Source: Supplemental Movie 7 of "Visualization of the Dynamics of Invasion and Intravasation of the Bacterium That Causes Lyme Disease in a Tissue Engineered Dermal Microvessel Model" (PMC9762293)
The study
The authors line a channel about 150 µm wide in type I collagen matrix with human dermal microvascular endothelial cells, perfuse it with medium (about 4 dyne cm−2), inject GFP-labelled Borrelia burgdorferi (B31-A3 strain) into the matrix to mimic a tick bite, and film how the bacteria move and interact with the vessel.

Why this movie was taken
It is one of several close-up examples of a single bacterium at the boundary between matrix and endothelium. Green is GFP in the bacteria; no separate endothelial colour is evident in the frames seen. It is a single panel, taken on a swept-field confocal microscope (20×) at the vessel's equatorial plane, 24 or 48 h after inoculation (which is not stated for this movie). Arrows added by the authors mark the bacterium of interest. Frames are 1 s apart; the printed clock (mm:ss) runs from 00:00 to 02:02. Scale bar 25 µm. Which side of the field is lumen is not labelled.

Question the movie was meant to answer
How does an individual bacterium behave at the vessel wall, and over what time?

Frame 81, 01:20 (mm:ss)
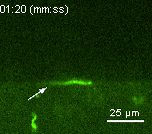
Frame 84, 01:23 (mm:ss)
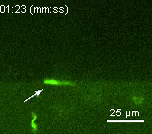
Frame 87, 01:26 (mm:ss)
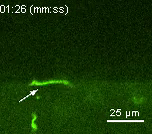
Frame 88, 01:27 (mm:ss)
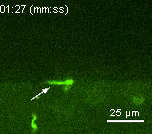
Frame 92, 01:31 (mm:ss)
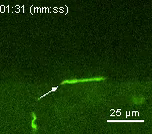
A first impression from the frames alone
A doubled-over cell springs open and, for the only lasting time, its front leaves the wall toward the lumen. Seen: after about 87 s confined to the boundary, the cell piles up into a knot with a dim limb dipping into the probable matrix (01:27). It compacts to about 15 µm, then opens to about 30 µm by 01:31 with its far end 2.5 to 3 µm on the probable luminal side. Earlier fast extensions (00:14, 00:41, 01:17, 01:20, 01:24) stayed essentially flat along the wall. Inference: this is probably intravasation at single-bacterium scale. The fold may be a wind-up that stores elastic energy and is released through a gap, or the gap may simply have been met by chance on this run.

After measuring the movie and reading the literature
Lyme bacterium folds, opens, and enters the vessel
One Lyme bacterium bunches to about half its length, opens with its front in the vessel and hangs by its rear until released; the paper already reports this crossing and tether, and at least six earlier bouts of bunching in the same cell led nowhere.

What cannot be tested comes first: this cell has no endothelial label or volume, and no movie measures force, so neither the gap nor any stored energy is shown.

The event itself is real. Between 86 and 88 s the bacterium shortens from about 28 to 15 µm, with a dim limb on the matrix side; by 91 s it is 30 µm long with its far end about 3 µm on the other side of the wall. Light is nearly kept and light per length rises about 1.7-fold, so the body was folded in focus. The wall moves by no more than one pixel. The far end then stays out, with the rear at the wall, until the cell is lost between 116 and 117 s; no earlier excursion reaches 2 µm.

That this is intravasation is supported, and published. Fig S5d and Fig 3d show this bacterium with lumen labelled and endothelium drawn from phase images. Three matched panels put the movie at the end of a stay of nearly six minutes, so '87 s confined' undercounts it. The legend describes the shuttling and the one-ended tether.

The wind-up idea is not supported. The cell had 7 to 9 compact bouts, according to threshold, and only the last preceded exit; a random three-second window holds a compact frame 39 to 73% of the time. Three to five earlier fast openings went along the wall, and the tightest folds, at 2 to 4 s, did not lead to exit. Some short frames at 57 to 65 s may be focus loss, which would trim the count.

Among four other crossings, one resembles this one: S6 bunches at the wall, then lies full length in the lumen. By a strict length limit its bunching was rare beforehand, which favours a link; by a looser one it was common. S3 and S4 first cross extended, and S5 re-extends into matrix after bunching and then crosses. So two of five movies fit and three do not.

The simplest account (inference) is bunching from reversal or a blocked end, a gap met during the search, and straightening by propulsion and flow. Trial-and-error entry is known in Leptospira, and end-first crossing with a held lagging part in B. burgdorferi leaving venules. In this one cell, a slide back of about 5 µm at 94 to 96 s and a slip of about 3 µm before release are unreported in the passages read; their cause is untested.

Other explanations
1. Elastic wind-up that promotes crossing: about 6%. For: the 11-15 µm opening follows the fold within 3 s; S6. Against: 3-5 earlier fast openings without exit, tighter folds without exit, 3 of 4 other crossings without a fold. Stored energy is untested and cannot be tested here.
2. The knot is the cell already threading the gap, gathered there: about 10%. For: dim limb on the matrix side with the bright knot at the edge; S6 spans the label while bunched; in S4 a cell already luminal is later bunched astride the wall (1:29). Against: the knot top is no higher than in earlier folds (top row 78, against 76-78). Not excluded.
3. Focus or projection artefact for 87-90 s: <5%. Signal is kept, drift <1 px. It may apply to short frames at 57-65 s, where signal falls to about half, so some counted bouts may not be true folds.
4. Two overlapping bacteria: <5%. About 30 µm exceeds the quoted 10-20 µm, but signal is steady and the whole object leaves in one frame; a long pre-division cell is possible.
5. Lifting without crossing: <5%, given the authors' phase-image line and abrupt loss.

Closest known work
Nearest: PMC9762293 (source, opened): this same event, Figs 3d and S5d. Left as new: only an unremarked fold, with no shown role, and small details of the tether in one cell.
PMC7434897 (opened, passages): Leptospira reverse more when one end is inserted in agar, and penetrate after several back-and-forth moves. Same kind of search; gel, no fold in the passages read.
PMC2408724 (opened, passages): B. burgdorferi leaving mouse venules goes end-first with reciprocal translation and adhesion of the middle or lagging part. Same held rear; opposite direction.
PMC12546650 (opened, passages): static electron microscopy of entry into lymphatics, transcellular and paracellular.
PMC12061299 (opened, passages): extravasation in similar vessels; no folding in the passages read.
PMC11792520 (opened; hits in references only; abstract argues for a transcellular route).
PMC4686178 (opened; no match for words sought).

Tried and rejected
First outline (threshold 75) merged tissue glow; discarded. Column heights in a check included static wall patches, so end heights from the outlined cell were used. The compaction count depends on threshold, so three are given; in S6 the conclusion changes with the limit (16 or 17.5 µm). Automatic outlines in S5 broke at label and arrow, so S5 was re-read frame by frame; S4, earlier called too dim, was brightened and does show an extended first crossing. S3-S5 are judged by eye. Searches for folding or buckling found no paper on a fold before endothelial crossing; weak evidence of absence.

